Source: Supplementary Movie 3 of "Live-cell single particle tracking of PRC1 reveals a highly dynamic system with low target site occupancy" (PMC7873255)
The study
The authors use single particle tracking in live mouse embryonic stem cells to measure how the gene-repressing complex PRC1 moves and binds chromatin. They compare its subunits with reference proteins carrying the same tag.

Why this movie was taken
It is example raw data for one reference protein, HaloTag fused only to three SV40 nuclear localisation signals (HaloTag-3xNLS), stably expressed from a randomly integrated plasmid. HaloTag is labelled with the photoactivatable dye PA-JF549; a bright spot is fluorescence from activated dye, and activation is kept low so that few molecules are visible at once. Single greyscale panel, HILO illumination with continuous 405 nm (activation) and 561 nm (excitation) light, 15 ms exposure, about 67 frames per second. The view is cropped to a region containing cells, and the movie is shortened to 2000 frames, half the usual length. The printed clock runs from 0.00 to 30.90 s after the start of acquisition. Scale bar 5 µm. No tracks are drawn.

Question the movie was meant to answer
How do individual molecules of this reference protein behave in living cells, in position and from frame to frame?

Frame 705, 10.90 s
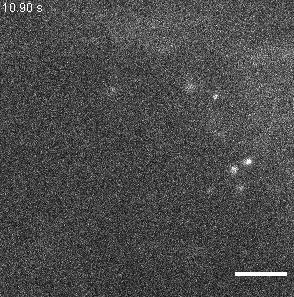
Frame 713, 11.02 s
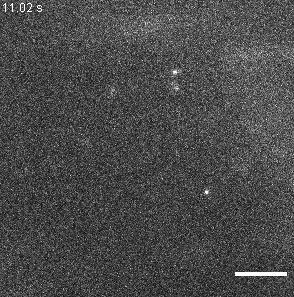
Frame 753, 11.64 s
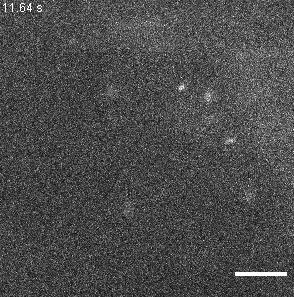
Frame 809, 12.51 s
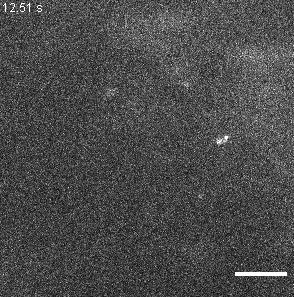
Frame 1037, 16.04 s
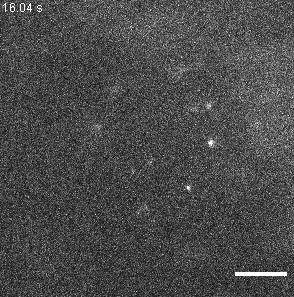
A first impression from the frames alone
One HaloTag-3xNLS signal moves fast but seems caged in an area about 2 µm across for 1.4 s. Seen: from 12.81 to 14.24 s a signal recurs in most views, alternately sharp and smeared. It steps by up to about 1.8 µm per 60 ms, yet its displacement is no larger after 0.3 s than after 60 ms. The sheets show sharp spots about 2 µm apart at 13.25 and 14.12 s. Known: a molecule on chromatin would not step this far, and a free one should leave focus in tens of milliseconds. Inference: the protein is mobile but enclosed in depth as well as laterally, for example in a nuclear lobe, micronucleus, bleb, vesicle or thin cytoplasmic pocket. A compartment that keeps a soluble NLS protein in focus for over a second is not explained by the background. A second spot at 13.37 s leaves identity open.

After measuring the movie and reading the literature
Free nuclear protein stays within two micrometres
In one 1.4-second event, one or two fast-moving molecules of a freely diffusing nuclear test protein kept crossing a patch about 2 micrometres wide, as they would inside a very small or nearly closed compartment whose identity the movie cannot show.

Two things must be said first. Only every fourth frame could be used, so a continuous 15 ms track was not tested. The movie has no depth, DNA, lamin or membrane signal, so what encloses the molecule is unknown.

A HaloTag carrying only nuclear localisation signals should wander widely and leave a thin focal plane within tens of milliseconds. One signal here does not. Between 12.8 and 14.2 s a spot is detected in one patch in 21 of 24 sampled frames, against 8 of 476 at other times, and it is plain to the eye.

The motion is fast and bounded. Mean squared displacement is 0.96+-0.19 µm² after 62 ms and no larger after 310 ms; shuffling the order of positions changes nothing; the positions span 2.2 µm. The first and second halves each show the plateau alone. A stationary spot in the same movie spreads only 0.10 µm, so drift and chromatin binding are excluded.

Simulation compares the options. A molecule free in all directions at 5 µm²/s would be seen in fewer than three frames, and none of 400 reached 15. Inside a closed sphere of radius 1.2 µm, molecules at 8-12 µm²/s are seen in 20 or more frames in 52-58% of runs and match the displacements. The open tip of a thin nucleus reaches 20 frames in 2-6%, and of a thicker nucleus in none. A small, nearly closed volume is therefore preferred, but an open thin tip is not excluded for an event picked from many.

Several measurements count against the first reader's single caged molecule. A second object appears at 865 and 913; frames 885 and 889 are empty; brightness falls in the middle. The second half is wider and its last positions lie furthest out. Two successive occupants fit as well as one. The local burst rate makes many passers-by unlikely but two or three quite possible. The patch is also on the extended axis of the oblique band, past its sparse end, so it is probably related to the labelled cell.

This is one event. No clear repeat was found in the two other 67 Hz movies opened.

The paper pools this protein into a bound fraction and a D* histogram, and no passage or figure examined shows such a track. The physics is known: Rad52-Halo filling a yeast nucleus of about 0.8 µm radius is the nearest case, and Spot-On treats confinement and loss of focus for Halo-3xNLS. What remains is one tidy example in a mouse ES cell, in a compartment that is not identified.

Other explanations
(a) Openly connected tip of a thin labelled nucleus (about 0.2). Test run: a thin ellipsoid (semi-axes 6 x 1.25 x 1.2 µm) with D=8 gives a mean of 9.1 of 24 frames and >=20 in 6%; D=12 gives 2%, against 52-58% for the closed sphere. A nucleus of 2.5 µm semi-axis gives 0%. So an open tip is roughly ten times less likely per molecule, but this event was picked from many, and the site is on the band axis, so it is not excluded. (b) Several unrelated molecules passing through: arena rate 11 bursts in 29.5 s; >=5 in 1.43 s has p=2e-4, >=7 p=1.5e-6, but >=2 has p=0.10 and >=3 p=0.017, and bursts cluster in time (749-801 about 1.8 µm away), so 2-3 molecules are quite possible; many are not. About 0.1. (c) Two successive occupants: fitted flux 5377, 1917, 3969 in three phases with a two-frame gap; about as likely as one blinking or defocusing molecule; each half is bounded by itself. (d) Bound or slow molecule: excluded by steps; a stationary spot in the same movie (1469-1585) has rms 0.10 µm and MSD 0.01-0.02. (e) Free dye or protein in a vesicle: brightness is ordinary, no marker; about 0.05-0.1, and it is a form of the small-compartment reading. (f) Noise, drift, splicing: detections reach z=10-23 and the stationary spot does not drift; <0.03.

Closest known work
Nearest: PMC7924958 (opened by passages): Rad52-Halo in yeast, MSD fitted by a confinement radius of 800 nm, the size of the nucleus. Same signature and similar size; different protein, slower, yeast. PMC5809147 (Spot-On, opened by passages): Halo-3xNLS tracking; confinement lowers apparent D, fast molecules leave a roughly 700 nm focus, motion blur biases fits. Same protein type and physics; simulated nucleus of 4 µm radius, no individual long-lived case in the passages read. PMC5314786 (opened by passages): labelled tRNA in bacteria, D about 8 µm²/s, followed over seconds, MSD plateau from cell confinement. PMC3206950 (abstract only): micronuclei form by nuclear budding; no tracking. What is left as new: one example of this behaviour for HaloTag-3xNLS in a mouse ES cell, with the compartment unidentified.

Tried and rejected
Automatic search for similar cases in three movies: the H2B and RING1B hits that were viewed were rejected as immobile, slow or weak. Main-movie 217-257 at (204,187) has several simultaneous spots; 1765-1793 at (140,162) has only 6 detections; neither is counted. Transient binding as the cause of sharp frames: not needed. An open nuclear tip as the favoured identity: tested by simulation and lowered, because an open thin tip rarely holds a fast molecule this long. Full-rate linking: not possible.

